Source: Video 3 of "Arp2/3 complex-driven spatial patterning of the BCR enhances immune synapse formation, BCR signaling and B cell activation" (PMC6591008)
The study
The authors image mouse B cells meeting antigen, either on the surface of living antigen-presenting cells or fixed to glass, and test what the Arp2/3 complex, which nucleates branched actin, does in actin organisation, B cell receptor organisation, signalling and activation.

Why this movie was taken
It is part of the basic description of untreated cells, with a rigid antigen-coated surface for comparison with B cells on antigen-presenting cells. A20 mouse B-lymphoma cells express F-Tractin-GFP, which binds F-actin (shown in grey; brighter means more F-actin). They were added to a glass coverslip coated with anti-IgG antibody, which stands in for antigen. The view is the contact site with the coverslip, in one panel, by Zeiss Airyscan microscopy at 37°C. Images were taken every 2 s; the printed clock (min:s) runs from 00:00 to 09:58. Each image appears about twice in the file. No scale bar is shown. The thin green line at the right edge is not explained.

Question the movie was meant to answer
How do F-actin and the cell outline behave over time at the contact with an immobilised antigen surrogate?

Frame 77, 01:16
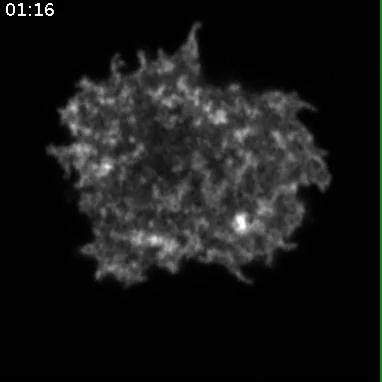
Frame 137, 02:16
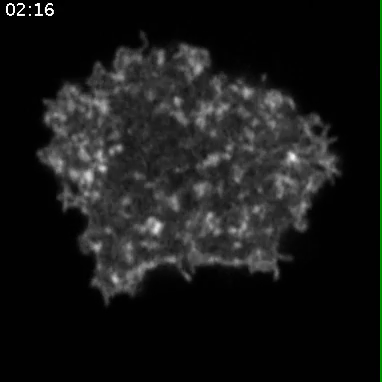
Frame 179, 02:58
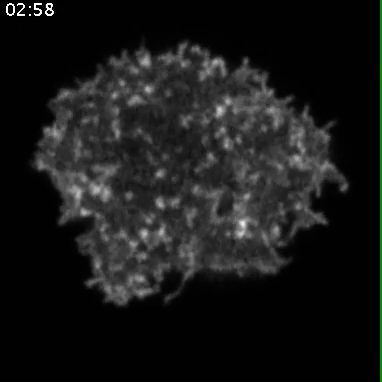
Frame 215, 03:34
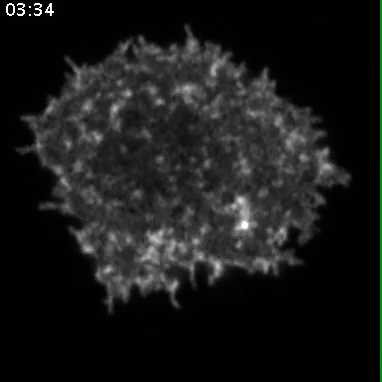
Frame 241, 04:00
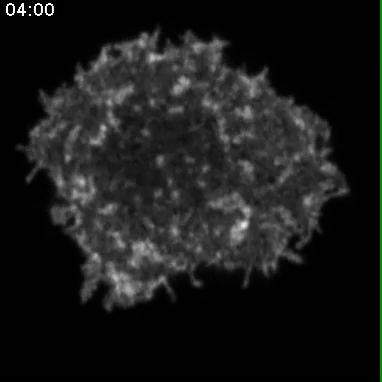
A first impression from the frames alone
One actin site stays in place and relights through almost the whole movie. Across the fixed-position close-ups, a compact F-actin focus is lit at 00:34. A bright focus, or its remnant, then lies at the same spot, within about one focus width, in most later frames to 09:58. The notes and summary follow this site only to just past 06:20, but the bright point beside the clearing at 07:42-08:16, 08:28-09:06 and 09:24-09:58 occupies the same place. Meanwhile the contact doubles and the outer network flows inward by 2-3% of contact width per minute, enough to carry a passive patch well away. The site survives dimming (near 02:20, 06:10 and 07:24) and changes from dot to hook to streak, so the position lasts although the actin turns over. This implies a position cue under the actin: a clump of anti-IgG, a trapped receptor cluster, an adhesion or a stalled endocytic site. The boundary of the clearing later settles beside it, so it may help pin that boundary.

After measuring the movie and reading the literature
One actin spot holds its place ten minutes
In one B cell spreading on antibody-coated glass, a single actin spot less than half a micrometre wide brightened and dimmed at the same position for nine and a half minutes, while most other actin spots lasted well under a minute.

Only actin is labelled and this is one site in one cell, so the cause cannot be tested here. Nor can the movie tell whether the site is held by the glass or by the cell, because the cell's centre also barely moves.

What is seen is clear. As the contact doubles in area, most actin spots are brief: at 648 sampled points the longest bright spell has a median of 26 s and a 95th percentile of 69 s. One point differs. A weak patch there fades, then a compact spot ignites at about half a minute. That exact pixel scores above z=2 in 94% of 300 images; the next best peak in the starting footprint reaches at most 27%. It is the strongest site in 9 of 10 one-minute windows and second in the other. It drifts by about 0.1 px/min and gives a straight line in a kymograph. All ten other patches measured move inward, though only six clearly so.

The spot is not constant. It falls to about a fifth of its high-end excess at 142 s and recovers. Afterwards it swings up to about twofold but never goes out, so 'relights' fits the early part better than the later dips. Arms and an arc extend from it and vanish while the core stays. When the cell already covered the point at 14-16 s there was almost no excess light, which argues against a bright particle on the glass. There is no regular rhythm, and outward spread is no clearer than at control points.

A cue held in place that keeps driving actin assembly is the likeliest reading, at about 60%. Antigen clump, surface bump, clathrin plaque, stalled extraction and adhesion all remain open. Two results weaken it. Six other foci last 104-220 s and also drift little, so this may be the extreme of a range. A structure fixed inside the cell is not excluded.

None of the five other movies repeats it, but none is a fair test: two last 60 s and three use APCs. In Video 8 two spots on dark-hole rims stay fixed for a minute without strong dimming.

The source paper shows stills of this cell in Fig 1F but does not mark or describe the site. The nearest paper opened, PMC6917489, reports Arp2/3 foci in B cell synapses, most lasting under 5 s on soft membrane sheets. What remains new is one position kept for about 9.5 min on rigid glass, in one cell. The claim that it pins the clearing border was not tested.

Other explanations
(a) Constant fluorescent dirt or optical spot, about 3%. At 14-16 s, with the cell already over the point, excess is ~11 grey levels against ~167 at the high end, and arms extend from it. A dim particle arriving near 30 s could still supply up to ~36 levels, the later minimum.
(b) Unrelated foci passing by chance, about 2%. No pixel in the starting footprint approaches the score; one straight track.
(c) Extreme of ordinary long-lived foci, no special cue, about 20%. For: six other foci last 104-220 s and also drift by at most 1.5 px/min, so staying put is not unique; their 6-px search box limits the drift that could be seen. Against: this one lasts more than twice as long by the same rule.
(d) A structure fixed inside the cell (centrosome, large endosome with actin), about 15%. For: the cell centre is also nearly stationary. Against: the site is ~80 px off centre and kept its position while the area doubled. Not excluded.
Oscillator or wave source: came out negative, so not part of the explanation.

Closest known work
Nearest: PMC6917489 (opened). Same: Arp2/3-made actin foci at B cell synapses, some with antigen, fibres growing from them. Differs: membrane sheets, faster imaging and stricter tracking, with most foci under 5 s, so its lifetimes are not directly comparable with mine. Left as new: one position kept for ~9.5 min on rigid glass, in 1 cell.
PMC10715734 (opened): N-WASP-sustained inner foci that move inward; this one does not.
PMC5511353 (opened): clathrin plaques with N-WASP and F-actin, described as long-lived and adhesive in some studies; HeLa cells, not B cells.
PMC12864879 (opened): membrane curvature nucleates actin through Cdc42-FBP17-N-WASP; not B cells in the passages read.
PMC3206032, PMC10202956 (abstracts only): adhesive ventral actin waves; oscillating podosomes in immune cells.

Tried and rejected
Regular pulsing: no better than random positions. Wave emitter: outward lags of 0-6 s resemble 21 control points. Full relighting at every dip: after about 146 s the site never drops below z=2, so most dips are dimming only. Constant debris: near-zero excess at 14-16 s. Stable dark hole under the site: not found. 60-s persistence as a test in Videos 8 and 9: uninformative, since the top six peaks are present 93-100% of the time in Video 8, and five of six 100% of the time under CK-666 in Video 9; this gives no evidence that such sites need Arp2/3. On APCs the best sites reach z 1.5-2.6 and 66-85% presence, so no equal was found there. Border pinning: not tested.

